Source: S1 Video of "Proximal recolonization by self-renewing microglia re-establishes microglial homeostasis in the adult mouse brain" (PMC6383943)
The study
The authors deplete microglia, the resident immune cells of the brain, by feeding adult mice a diet containing the CSF1R inhibitor PLX5622 for 2 weeks. They then return the mice to normal diet and study the microglia found in the brain at later times.

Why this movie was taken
It is the untreated control for live imaging of microglia; a companion movie shows a slice taken 6 days after the end of the drug diet. The slice is an acute 300 µm coronal brain slice from a heterozygous CX3CR1-eGFP/+ reporter mouse, in which microglia express eGFP (shown here in greyscale, single panel). Cortical microglia were imaged 50 to 100 µm below the slice surface with a 40x objective on an epifluorescence microscope. Each frame is a projection of a z-stack, one per minute; the printed clock is in minutes and runs from 00:00 to 00:15. The legend gives a 10 µm scale bar, but none is visible in the two frames checked.

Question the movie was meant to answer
What, if anything, do the cell body and processes of a microglial cell from an untreated brain do over about 15 minutes?

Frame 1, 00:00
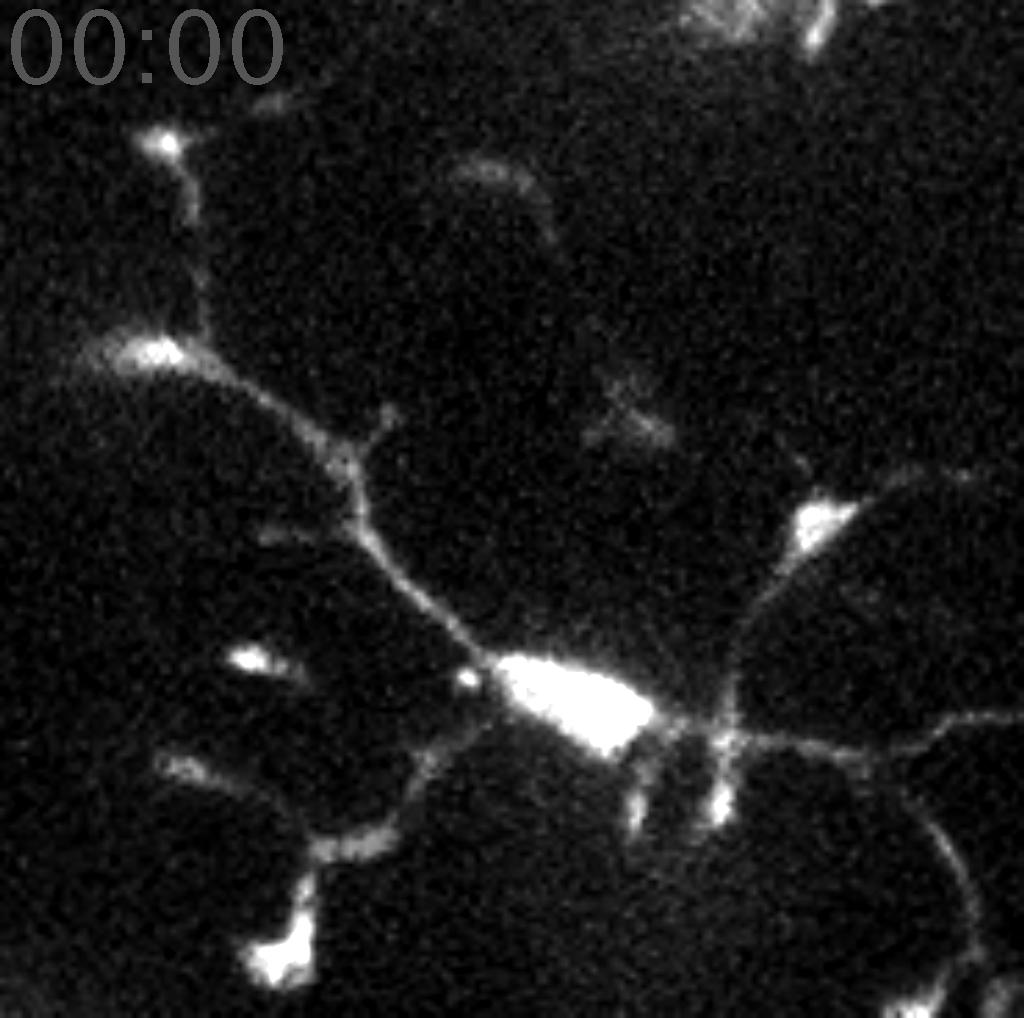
The cell in view is a cortical microglial cell, the brain's resident immune cell, from a mouse that never received the CSF1R inhibitor. CX3CR1-driven eGFP fills its cytoplasm, so signal largely follows cell thickness: the soma saturates while thin branches look faint. In intact brain, such cells are known to keep the soma in place while actin-driven processes extend and retract over minutes, sampling the tissue around neurons, synapses and vessels. ATP from injured cells, sensed through P2Y12, can turn this patrol into directed outgrowth. The movie asks how much of this an untreated cell does in 15 minutes, as a baseline for cells found after depletion.

At the start the cell is ramified, not rounded or amoeboid. Its compact, elongated soma sends slender primary processes from both ends, which fork into secondary branches and short side twigs. Several branches carry thick, bright swellings at tips or forks, perhaps cytoplasm gathered where a process is remodelling, or a segment running along the depth axis and stacked by the projection. The detached pieces are probably processes that leave the imaged volume or belong to neighbours. Slicing itself injures tissue, so some activation is possible even at this depth. One frame cannot show motility; the side twigs and swollen tips are the places to watch.

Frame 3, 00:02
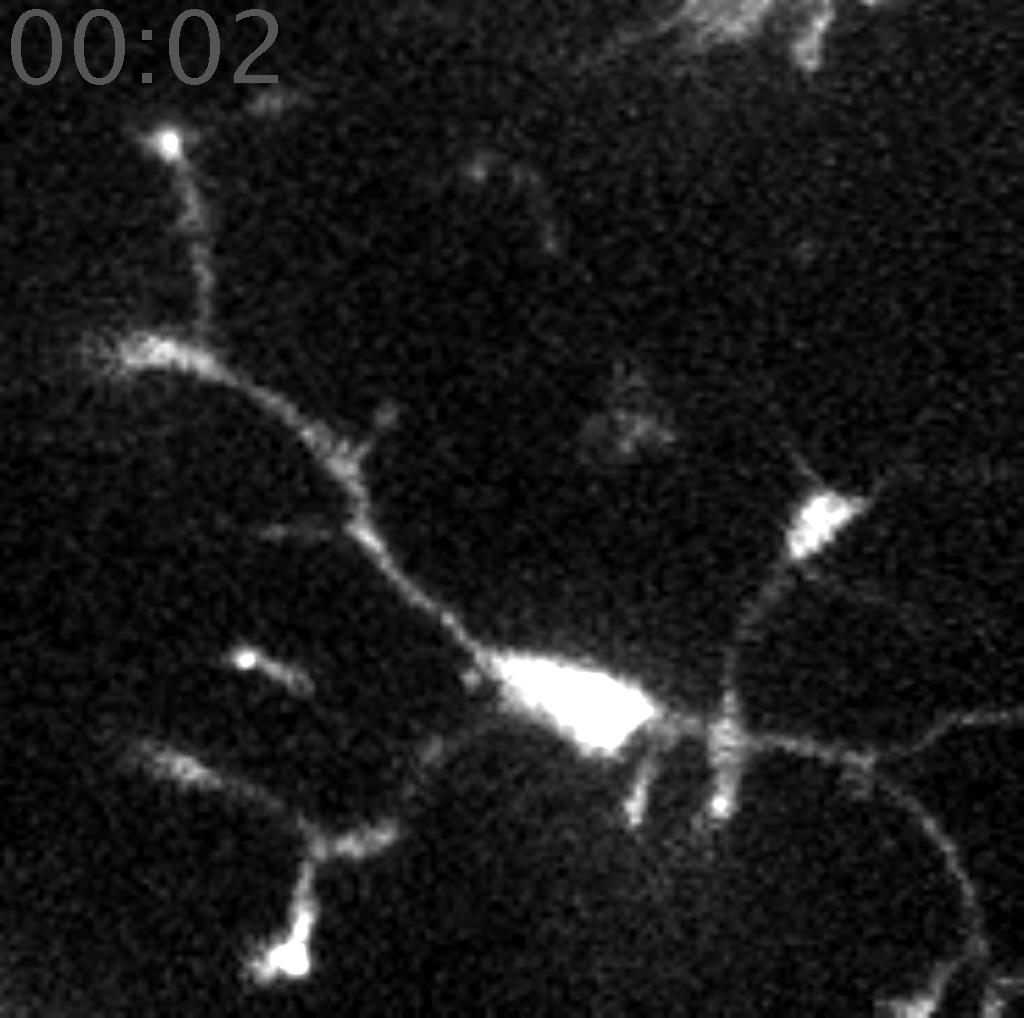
The microglial cell keeps its soma and main branches in place while it remodels its outermost processes, as expected of surveillance by an anchored cell. On the lower branch system, the outer side branch lengthens slightly away from the soma over both minutes, while the swollen end of its sister branch shrinks from a broad foot to a narrower one. Growth and withdrawal within one arbor suggest local control, probably by actin assembling at some tips and disassembling at others, rather than a whole-cell response.

The large swelling on the upper branch dims and evens out into its shaft, so cytoplasm may be redistributing; this slightly favours remodelling over a fixed depth-axis segment, though movement in depth could look similar. Beyond the swelling on the opposite side of the cell, one fine twig fades stepwise while a short neighbouring one becomes clearer: retraction and extension, or twigs shifting in depth. No shared direction of outgrowth points to an injury signal so far.

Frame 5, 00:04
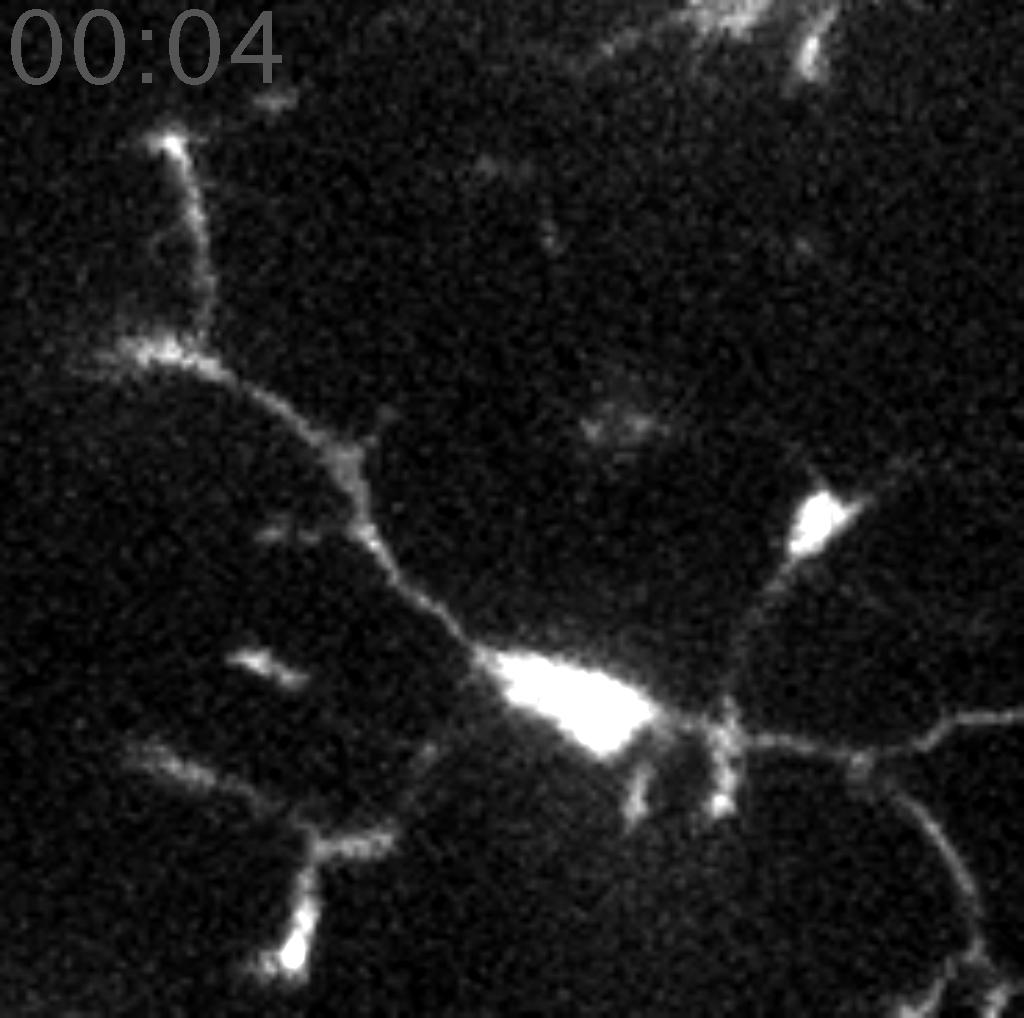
The anchored microglial cell keeps exchanging small protrusions while its soma and primary branches hold position, so surveillance remains a matter of fine processes. Near the soma, a tiny bud at the pole facing the upper branch is only a trace by 00:03 and is then no longer distinct, and the knobbed side twig farther along that branch also dims stepwise, fitting retraction. At the swelling on the opposite side, both fine twigs now withdraw: the one facing the upper branch weakens, and its longer neighbour keeps a clear inner part but loses most of its outer length. Both twigs losing signal points to drawing in at this end, though depth shifts remain possible.

Cytoplasm probably moves within processes too: the knob ending the thin upper branch loses some signal as its shaft brightens, and the detached process changes from a bright tip with a faint tail to a more even rod. The lower foot keeps narrowing, but its sister branch has stopped lengthening, so extension there came as a brief bout. The changes still share no direction, as expected of local patrol.

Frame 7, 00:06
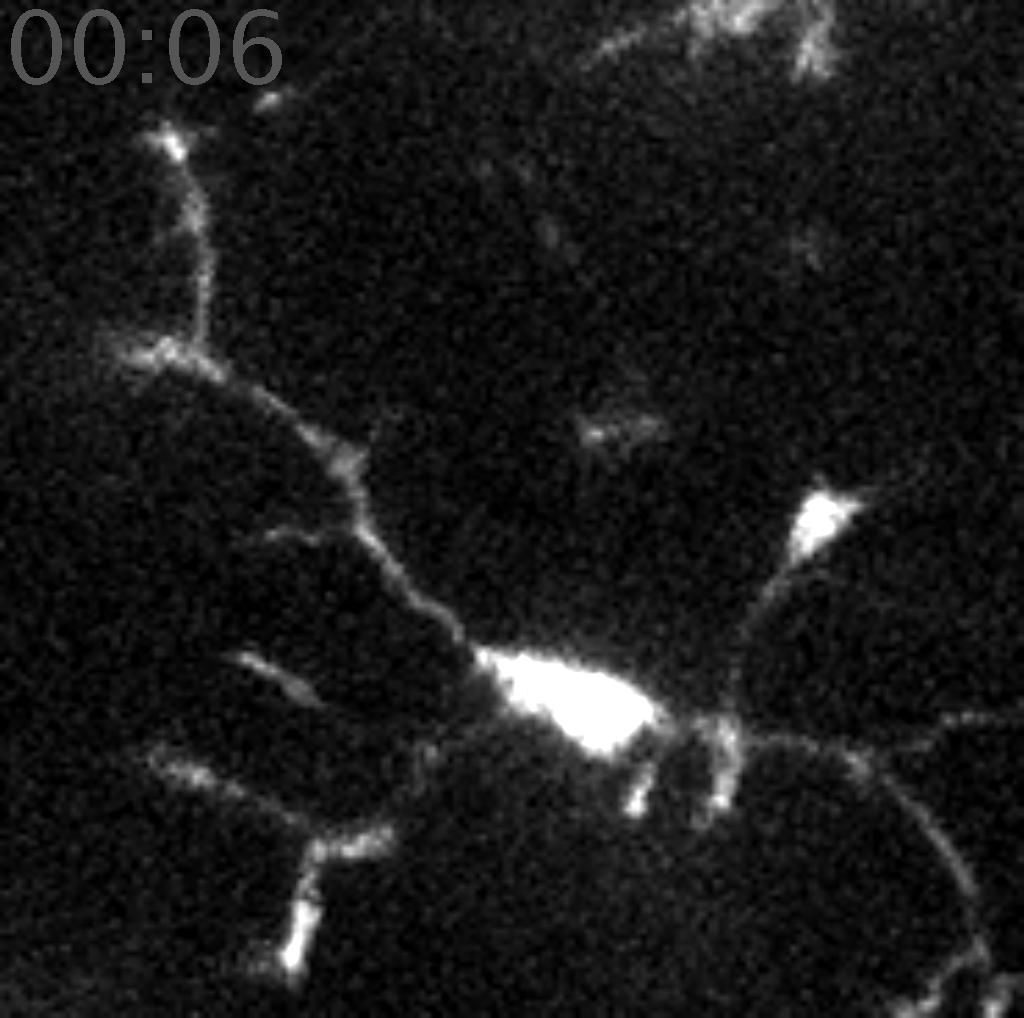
The microglial cell now takes back some of the reach it gained earlier, so its surveillance looks like probing and withdrawal, not steady growth, while soma and primary branches stay anchored. What was left of the fine twigs on the bright swelling fades over both minutes, leaving short points. The swelling itself is at its brightest around 00:05, about a fifth above its starting signal, so cytoplasm from the withdrawn twigs may have collected there. The outer side branch of the lower arbor also pulls back slightly, undoing more than half of its early extension, and the foot of its sister branch finishes narrowing.

On the upper branch, the short twig at the bend has already dimmed and now stays faint, whereas the longer twig nearer the soma changes from separate beads to a thin continuous thread. The detached process loses its bright tip and lengthens toward the soma as it thins, so cytoplasm is probably spreading along it, though a tilt in depth could look similar. Such opposite changes minutes apart suggest local actin turnover; no common target appears.

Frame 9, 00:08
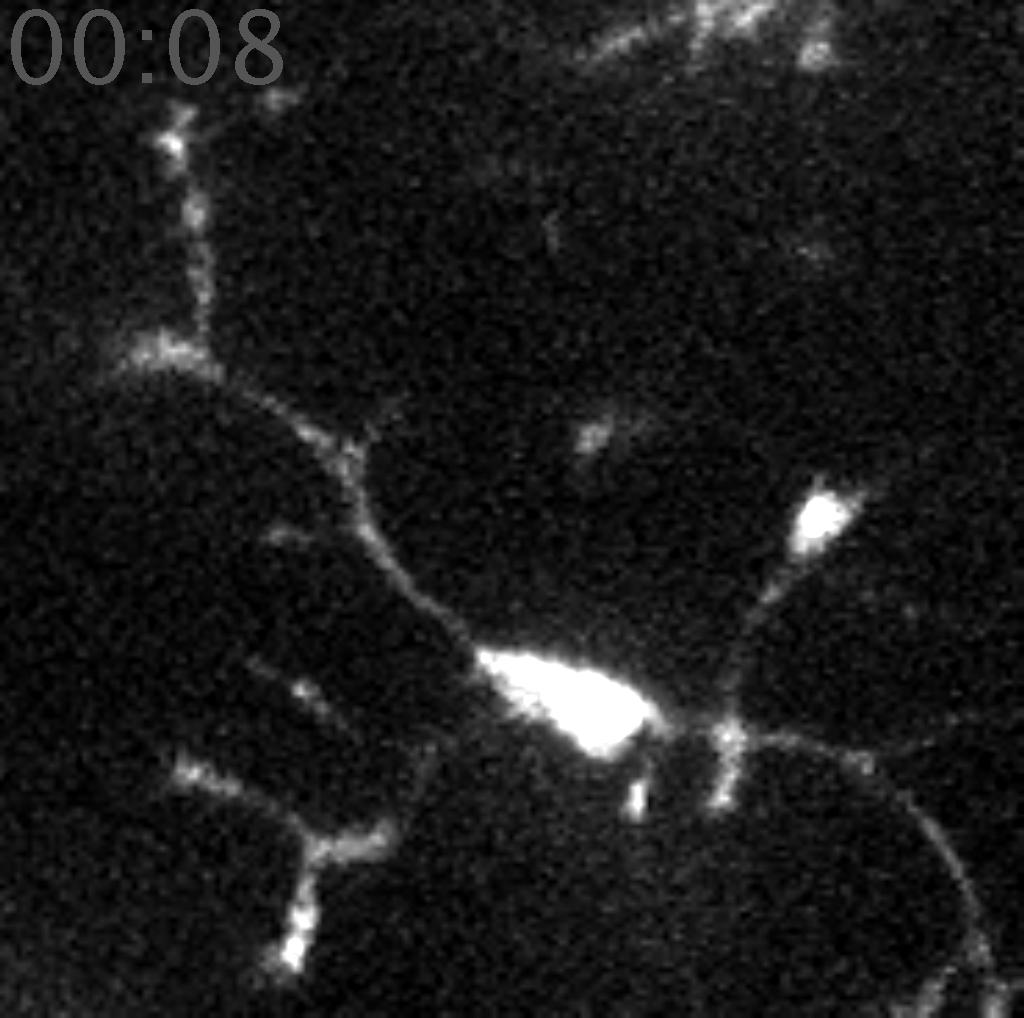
The microglial cell keeps redirecting its probing without moving its soma: sites that were withdrawing now grow, and the reverse. The short twig at the bend of the upper branch, which had dimmed, becomes clearer and reaches outward again, and the thin upper branch adds a small protrusion at its tip. Meanwhile the twig nearer the soma breaks up and leaves only a short segment, so its continuous thread was brief. The outer side branch of the lower arbor keeps shortening, its end becoming more compact, and the long side branch on the opposite side dims stepwise, by thinning or a shift in depth.

In the detached process, the bright spot sits at the outer end first, then nearer the soma with faint thread on both sides. The total signal of this process falls by more than a third within these two minutes, so cytoplasm shifting along it cannot be the whole story: the process is probably also drawing in toward the soma or leaving the imaged depth. The thin upper branch is beaded again. Local cytoskeletal remodelling probably drives these changes; no common direction suggests an injury response.

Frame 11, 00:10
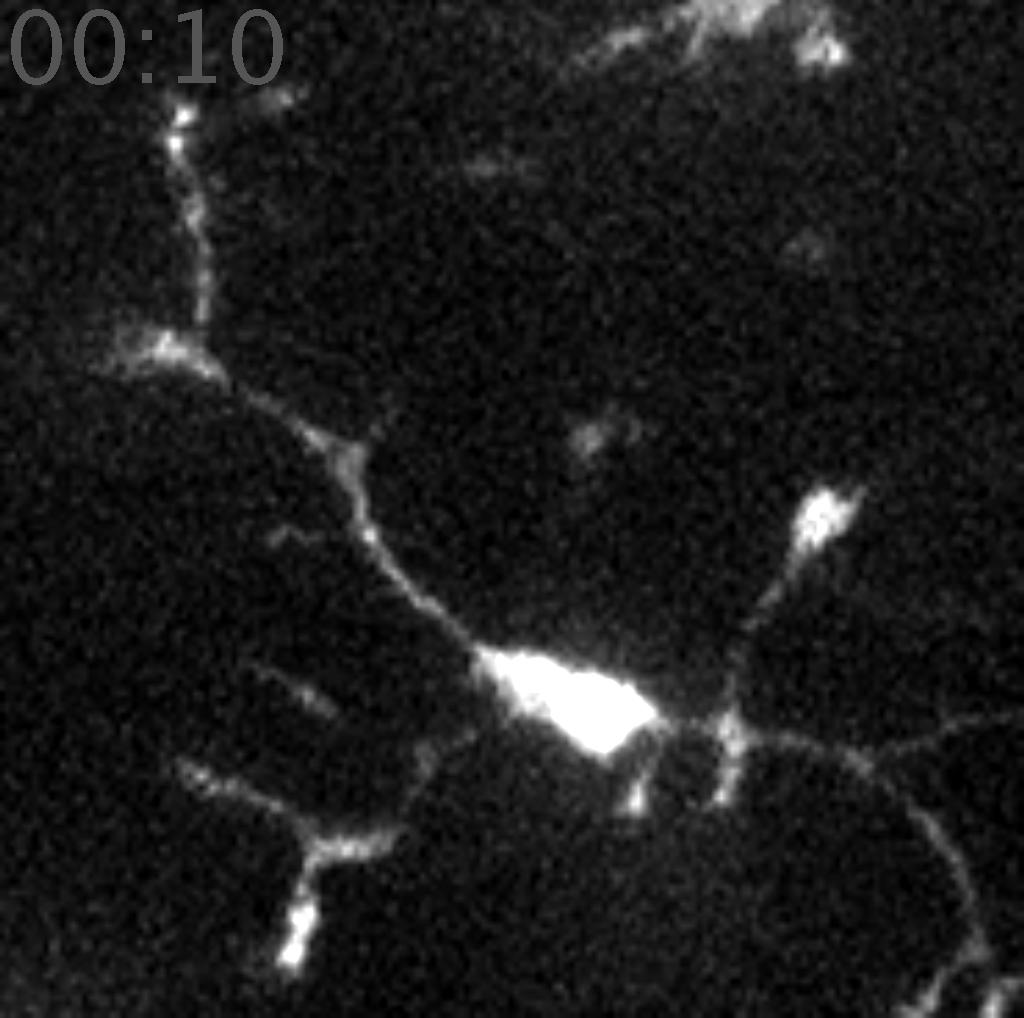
The microglial cell keeps its soma and main branches anchored while cytoplasm and fine protrusions shift locally. The small protrusion on the thin upper branch fills by 00:09 and is still a bright tip at 00:10, so this probe lasts at least two minutes. The short twig at the bend straightens and sharpens in the first minute, then fades in the second but stays visible, so it changes strength without being lost.

Two swollen ends lose bulk. The outer side branch of the lower arbor changes from a blunt, bright end to a thin taper while holding nearly the same reach, and the large swelling on the opposite side dims late and shows short points at its outer edge. Cytoplasm is probably moving out of both as their actin rearranges.

Thin links from the soma to the lower arbor and to the short process beneath it become slightly clearer together at 00:10, so a small focus change may contribute; they support both belonging to this cell. The long opposite side branch also reappears, well below its earlier brightness, so part of it at least had not withdrawn.

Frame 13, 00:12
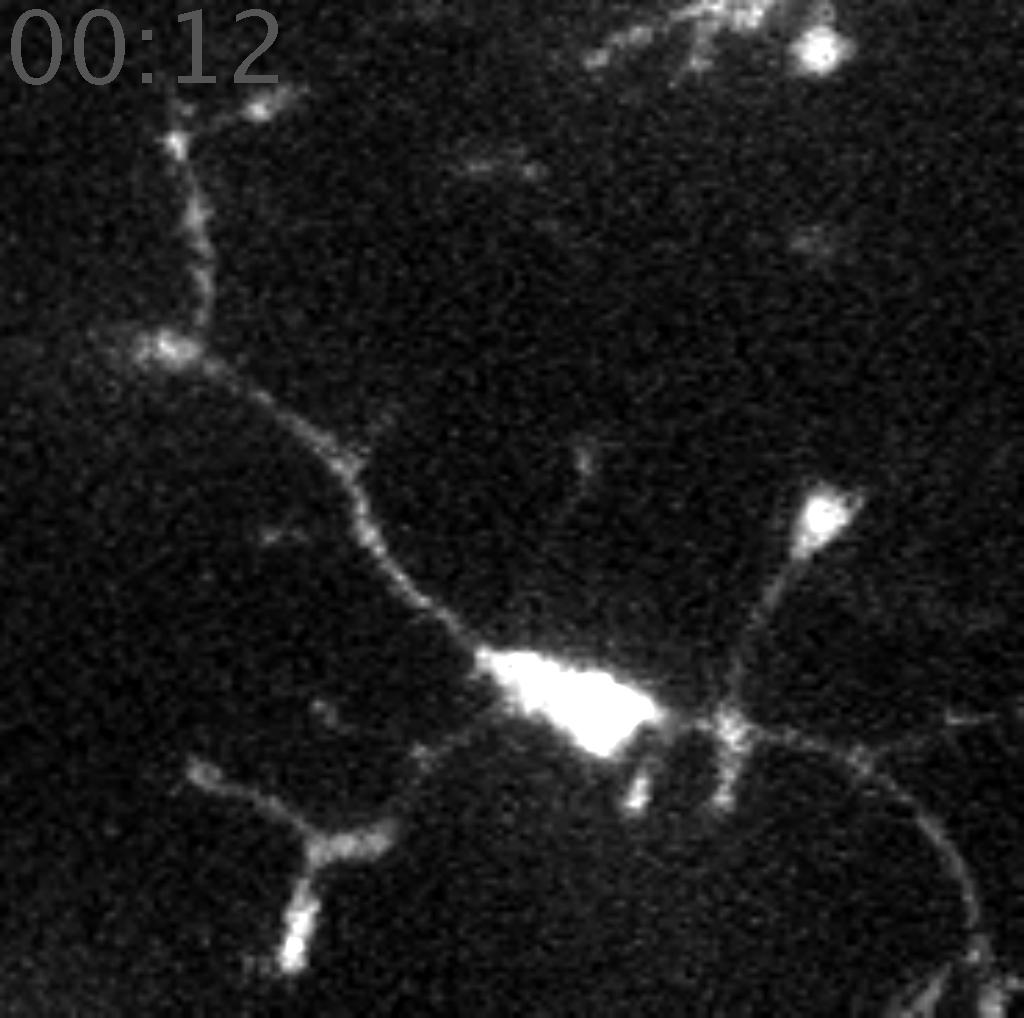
The microglial cell shifts emphasis between two existing arms of one process while soma and primary branches stay anchored. On the thin upper branch, the tip that had filled earlier dims over both minutes, as a neighbouring side segment, faintly present since the start, brightens and its fine link to the branch becomes clearer. Cytoplasm probably moves from one arm of this fork into the other. Lower on the same shaft, a short twig that showed in pieces at 00:09 connects to the shaft at 00:11 and fades again, fitting repeated weak probing at one site.

Elsewhere the cell mostly draws in. The isolated segment above the soma loses its outer part and moves its remaining signal toward the soma, with a thin tail pointing that way; it is probably a process of this cell being withdrawn, although the tail cannot be followed all the way to the soma. The detached process beside the lower arbor loses its outer thread, leaving a short remnant nearer the soma, which also fits withdrawal, though it could be leaving the imaged depth. The lower arbor's outer branch shortens slightly to a small knob. Losses beside gains still fit local actin turnover without a shared target.

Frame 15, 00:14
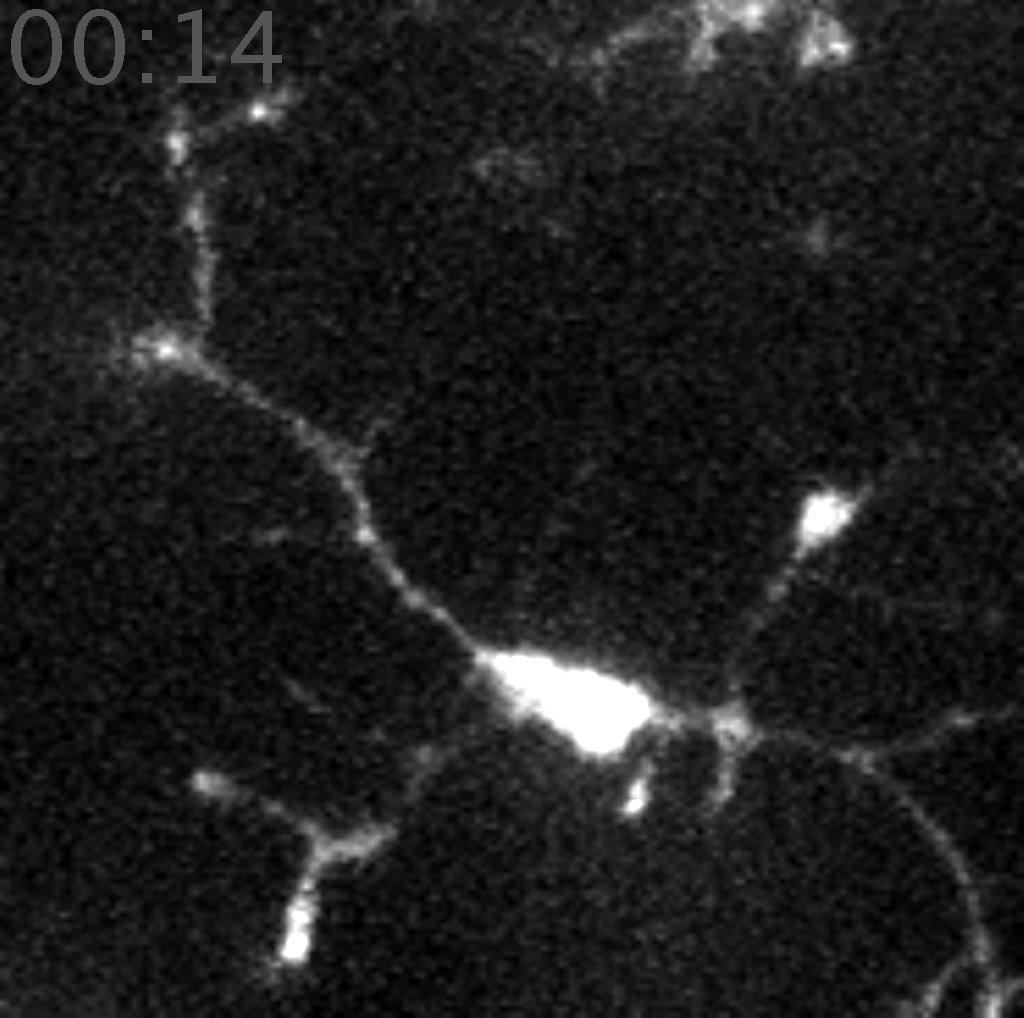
The microglial cell shows a few faint signs of renewed probing while it mostly keeps drawing in, with soma and primary branches anchored. The swelling on the opposite side shows a very faint thread outward at 00:14, where earlier twigs had been lost; it is close to the noise, so renewed growth there is only possible. The detached process beside the lower arbor changes from a compact remnant to a thin line reaching slightly farther from the soma. Its total signal nevertheless keeps falling, to under a tenth of what it was at the start, so most of it has withdrawn or left the imaged depth and only a thin strand remains.

Other parts shrink. The lower arbor's outer branch pulls in slightly farther and its knob rounds up. The short process below the fork beside the soma thins, continuing a steady loss since the start, and the isolated segment above the soma fades stepwise until almost nothing remains, completing its disappearance.

A rounded swelling on a neighbouring process flattens, then opens into a dim-centred, lobed shape. It may be unfolding, or curling around something unlabelled; no cargo is visible. These mixed, local changes still show no shared target.

